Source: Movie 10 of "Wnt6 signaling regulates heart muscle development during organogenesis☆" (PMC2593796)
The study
The authors lower or raise the signalling protein Wnt6 in Xenopus embryos, using morpholinos, heat-shock transgenes and a drug acting on Wnt/β-catenin signalling, and examine what happens to the heart and to heart gene expression.

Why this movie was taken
It belongs to the stage-specific overexpression experiments. The animal is transgenic, carrying full-length Xenopus Wnt6 under the Xenopus heat shock protein 70 promoter, together with GFP, which was used to identify transgenic embryos. Heat shock was given at stage 22 and the living animal was filmed at stage 42. Single view of the heart area, anterior to the left, apparently in ordinary visible light; no fluorescent marker is evident. Movie 9 is the non-transgenic control and Movie 11 another Wnt6-overexpressing animal. No clock or scale bar is printed; frame interval and playback speed are not stated.

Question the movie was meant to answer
What do the size, appearance and movement of the heart area look like in a stage 42 animal made to overexpress Wnt6 from stage 22?

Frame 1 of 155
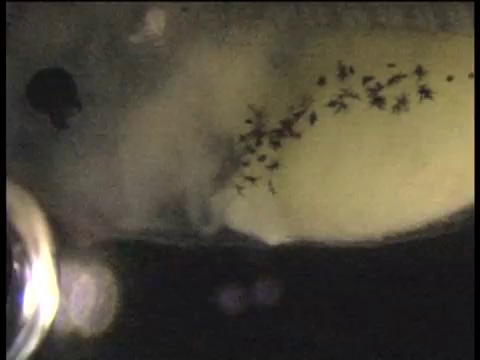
This is a living stage 42 Xenopus tadpole, in which the heart should lie ventrally, between the pharynx and the yolk-rich gut. By this stage a normal heart has looped and is forming atria, a ventricle and an outflow tract; its cardiomyocytes contract in sequence to drive blood toward the gill arches. Here, heat shock at stage 22 switched on extra Wnt6 when heart precursors were already specified but, from other work, had not yet begun terminal muscle differentiation. In other Xenopus work, switching on β-catenin, the signal Wnt6 uses, at stages 22–23 lowers a heart-muscle gene and raises pericardial genes [PMC9363125]. The experiment therefore asks whether excess Wnt6 at that step limits how much working heart muscle forms.

The animal has otherwise built recognisable organs: a small, dark eye with a ventral notch, branched melanophores along the upper flank and over the front of the gut, and a large, opaque, yolk-filled gut. In the cardiac region, a slender U-shaped fold with a darker centre hangs against the front of the gut and is probably a heart chamber. The rest is hazy, partly translucent tissue with no obvious large, blood-filled chamber. That could mean a small heart, but overlying tissue or soft focus could hide more. One frame cannot show whether anything beats, so the test is whether this fold moves rhythmically while the gut and melanophores stay still.

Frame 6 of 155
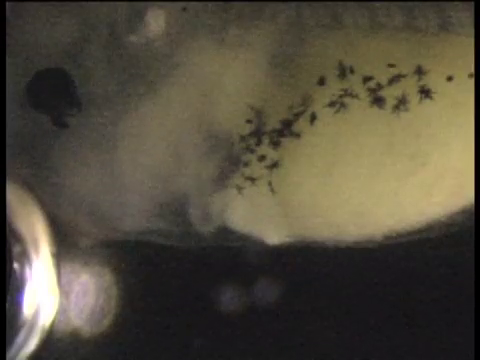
The thin-walled pouch tucked against the front of the gut is closing and is probably a heart chamber beginning to contract. It starts as an open, U-shaped sac with a dark centre. Over the next few frames the centre shrinks to about half its area and pales as the walls draw together, while the neighbouring melanophores and gut hold their positions. That local change favours movement of the pouch itself over drift of the whole animal, although a pull from neighbouring soft tissue could contribute.

If the pouch is cardiac, some muscle has probably differentiated and kept contractility despite the extra Wnt6, and the dark centre is probably a blood-filled cavity being emptied. The pouch looks small, but without the control its size cannot be judged, and I cannot yet assign it to atrium or ventricle. One change of shape is not yet a beat; the pouch must open again and repeat.

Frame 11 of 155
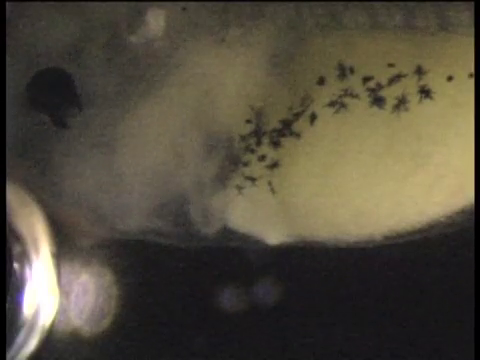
The pouch against the gut closes completely and then starts to reopen, as expected of a heart chamber that finishes contracting and begins to relax. Its dark centre disappears into a pale patch for about four frames, so the walls meet or nearly meet in this view. The front wall pulls back toward the gut at the same time, widening the dark, clear space ahead of it. That space is probably fluid in the pericardial cavity, exposed as the chamber shrinks. At the last frame a faint centre reappears and the ventral tip abruptly pushes outward again.

The eye, gut and melanophores hold their positions, so the whole animal is not drifting. A local closing followed at once by reopening makes active contraction more likely, suggesting some functional cardiomyocytes despite extra Wnt6. Movement of the mouth or pharyngeal floor could still pull this tissue, so a repeating cycle is needed, and the control is needed to judge size or strength.

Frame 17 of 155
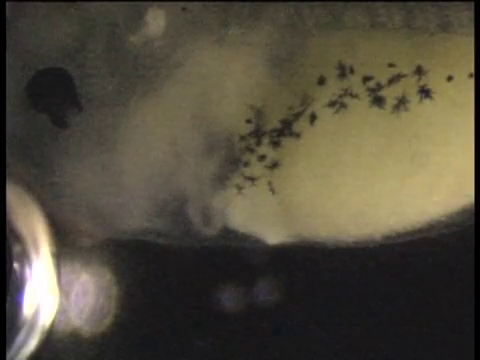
The pouch against the gut opens again, as a heart chamber would when its muscle relaxes and blood re-enters. Its centre starts faint, then darkens and widens within about three frames until a curved, U-shaped wall surrounds it, after which it stays open. The front wall moves forward again and narrows the clear, probably pericardial space. The eye, gut and melanophores stay in place, so the opening is local.

The pouch has now gone from open to closed and back to open, one full cycle and a return to the filled shape. A beating heart is now the best reading: some cardiomyocytes probably differentiated and contract despite extra Wnt6, and pharyngeal pulling is less likely but not excluded.

The chamber fills only a small part of the space ahead of the gut, consistent with reduced heart muscle, though only the control can establish that. Without a known frame interval, heart rate cannot be given.

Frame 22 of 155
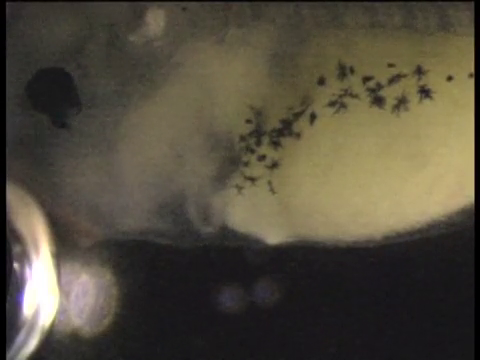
The pouch against the gut stays open while a second part of the heart appears to act: a dark patch dorsal to it, beside the front of the gut, becomes paler. Paling there resembles the loss of the dark centre when the pouch closed, so this is probably another chamber emptying. In normal stage 40–42 Xenopus hearts the thin-walled atrium lies dorsally and the thicker-walled ventricle ventrally [PMC2786259]. The dorsal patch could therefore be the atrium, and the pouch a ventricle receiving its blood. The pouch fits this: its centre remains dark and becomes slightly larger, and its front wall stays forward.

The pouch's ventral tip draws up toward the gut in the last two or three frames, although the centre has not closed. That could be the chamber shifting as the dorsal part contracts, or an early sign of its own contraction.

The gut and its melanophores hold still, so these movements are local. Two heart regions moving at different moments would suggest that extra Wnt6 left some ordered conduction, but the sequence must repeat.

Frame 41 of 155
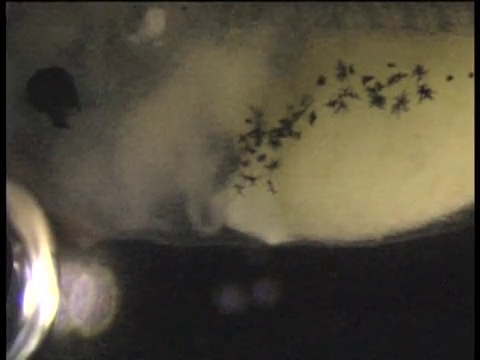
The heart repeats its beat with its two parts in order: the dorsal patch, probably the atrium, is pale first and darkens again just as the ventral pouch, probably the ventricle, begins to close. The pouch's open centre then disappears into a pale, blurred patch for several frames and returns as the same narrow, U-shaped sac. By the end the dorsal patch pales once more while the pouch is still full. An atrium that refills while the ventricle contracts would produce this alternation, and a simple tug from the pharynx would not easily do so.

The return to one shape, while the gut and melanophores hold still, suggests that some cardiomyocytes sustain coordinated contraction despite extra Wnt6. Apparent full closure argues against a very weak squeeze, though soft focus could mimic it. When open, the sac stays slender and pale-walled, with a greyish centre. No larger chamber appears in the fluid-like space ahead. This fits a heart with reduced muscle, but a deeper, hidden part remains possible.

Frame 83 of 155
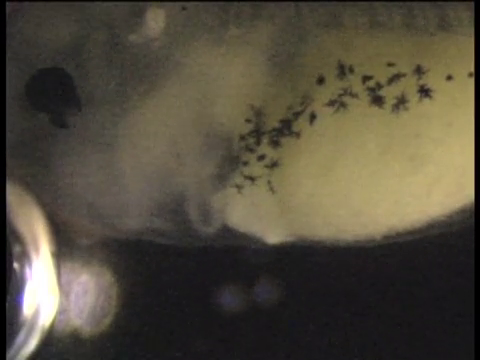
The heart keeps beating without any lasting change in size, shape or position. The ventral pouch closes to a pale fold twice in this interval, about 21 frames apart, and each time reopens to the same U-shaped sac. Between the two closures the dorsal patch pales while the pouch is still full, and it pales again at the end, so the probable atrium leads the probable ventricle in every beat so far. That order supports conduction through the heart from a pacemaker and makes passive pulling by the pharynx unlikely.

The pouch's centre is dark when open and pale when closed. This is what blood entering and leaving would do, but the change is a plain darkening without a reliable red tint, so blood movement is inferred and not seen directly.

Some cardiomyocytes therefore probably still contract and relax in order despite extra Wnt6. Even when filled, the chamber remains slender, and no larger chamber appears in the probable pericardial space. This persistent form fits reduced muscle better than a brief contracted state, but the missing control still limits that conclusion.

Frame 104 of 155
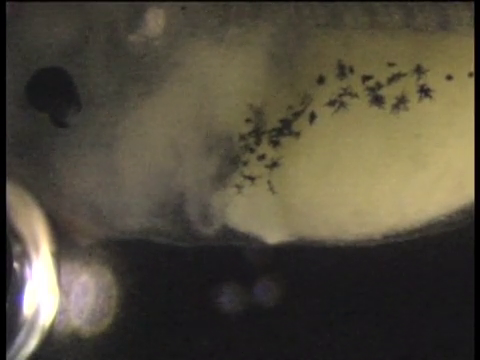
The heart probably keeps beating in the same way, with no lasting change in the chamber. The dorsal patch is pale at first while the ventral sac is open; the patch then darkens, the sac draws into a pale fold with no visible centre, and it reopens fully to the outline it had at the start. The gut and melanophores stay in place, and the probable pericardial space is neither swelling nor being filled by a larger chamber.

This steadiness suggests that the cardiomyocytes present contract reliably, so any defect in the visible heart lies more in how much muscle was built than in a beat that is failing during the clip. Because Wnt6 was induced many stages earlier, a small heart now would mean that early loss was not made good later, but that needs the control. The recognisable gut and eye do not prove adequate pumping: in other work, Xenopus embryos survive to swimming tadpole stages without a heartbeat, on oxygen that diffuses in [PMC2786259].

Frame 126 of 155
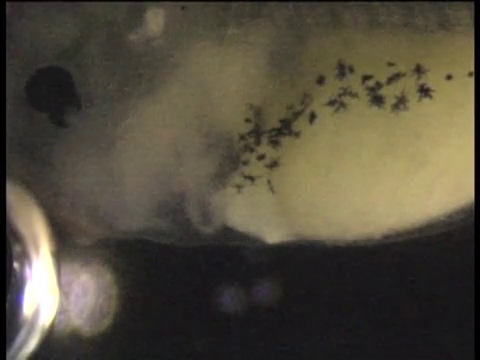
The heart's working state has not visibly changed: the dorsal patch pales, then the ventral sac closes to a pale fold and reopens to the same slender, U-shaped outline. By the end the dorsal patch is paling again, about 21 frames after it last did so. Recovery to one form suggests that the cardiomyocytes still relax as well as contract, with no sign of progressive dilation or arrest. The gut and melanophores hold still, and the probable pericardial space shows no lasting swelling.

Rhythmic change is confined to a narrow strip, from the dorsal patch down to the sac and its edges, while the hazy tissue ahead of the patch shows none. This suggests that the sac and patch make up most of the beating heart visible from this side, but muscle hidden by opaque tissue cannot be excluded.

The movie cannot show what became of the precursors that made no muscle, if any were lost: excess Wnt6 could have kept them undifferentiated, turned them toward pericardium, or removed them.

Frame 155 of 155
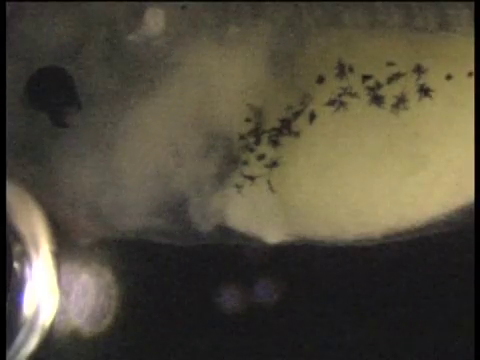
The heart completes another beat and begins the next, and its phases can be followed in order. The dorsal patch, probably the atrium, pales while the sac is full; the sac, probably the ventricle, then closes to a pale fold for about six frames and reopens. It stays open for about 14 frames, during which the dorsal patch pales again, and it is closing once more as the movie ends. The two closings begin about 21 frames apart, though without a frame interval this gives no heart rate. As the sac closes, its front wall pulls back and the probable pericardial space widens beside it, as expected if a chamber shrinks within a fluid-filled cavity.

The cardiomyocytes therefore probably still contract and relax in a coordinated way despite Wnt6 induction at stage 22. The visible chamber keeps the slender form it had at the start, which would fit excess Wnt6 limiting how much heart muscle formed without abolishing contractility. A deeper part may still be hidden, so attributing small size to Wnt6 needs the control and the second overexpressing animal.

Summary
A tadpole heart fills as its muscle relaxes and empties as its cardiomyocytes contract, atrium before ventricle. In this stage 42 animal two regions probably did this throughout. A ventral, U-shaped sac against the gut closed fully to a pale fold near frames 9, 30, 51, 72, 93, 115 and 136, and was closing again at 155, while gut and melanophores stayed nearly still. A dark patch dorsal to it paled about seven frames before each closure and darkened as the sac closed. The cycle is about 21 frames, and the sac is open for about 70% of it. Its ventral tip pushes out abruptly at reopening and withdraws a few frames before the centre closes; its front wall pulls back at closure. Dorsal atrium and ventral ventricle is the normal arrangement [PMC2786259], so the sac is probably the ventricle and the patch the atrium. Some cardiomyocytes and a pacemaker therefore probably formed and kept working after Wnt6 was induced at stage 22. Blood flow is inferred from darkening alone, with no reliable red tint. Without a frame interval, no heart rate can be given.

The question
Partly. In this Wnt6-overexpressing animal the visible heart is a small, slender sac, open in frames 41 and 104 and closing in frame 155, with a regular beat. In control Movie 9 the main beating chamber is larger and rounder: its cyclically changing centre covers roughly twice the image area of this one, and about three times in control-morpholino Movie 4. Magnification is not stated and views differ, so these ratios are only a guide. In Movie 11, also Wnt6-overexpressing from stage 22, I found no rhythmic movement in the heart area, and its legend reports only a faint tremor. Together these suggest that excess Wnt6 limited heart muscle, mildly here and severely there. In other work, β-catenin activation at stages 22–23 lowers a heart-muscle gene and raises pericardial genes [PMC9363125]. Two animals cannot prove the cause, wall thickness is not measurable, and pumped volume is unknown.

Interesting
1. The rhythm is strikingly steady, varying by only about a frame, but the cycle is longer than the 17 frames in control Movie 9 and 13 in Movie 4. All share the same pattern of repeated frames, so if they were captured and played back alike, this heart beats more slowly. Pacemaker cells may have formed but fire less often; temperature or handling could also explain it. Confidence in slowing is moderate. Calcium imaging at a known frame rate and temperature would test it.

2. The dorsal region leads the ventral one in every beat, and smaller moving regions also lie dorsal to the main chamber in both controls. The sac's centre even enlarges by about 15% as the dorsal patch pales, as if the atrium tops up the ventricle. Excess Wnt6 may thus shrink the ventricle while sparing conduction order. The order is fairly certain; chamber identity is probable. Chamber-specific staining and three-dimensional reconstruction would tell.

3. This animal beats and the Movie 11 animal does not, despite the same treatment. Transgene dose or mosaic expression could set how many precursors make muscle. This is a guess; comparing GFP level, Wnt6 level and heart-muscle area across many animals would test it.

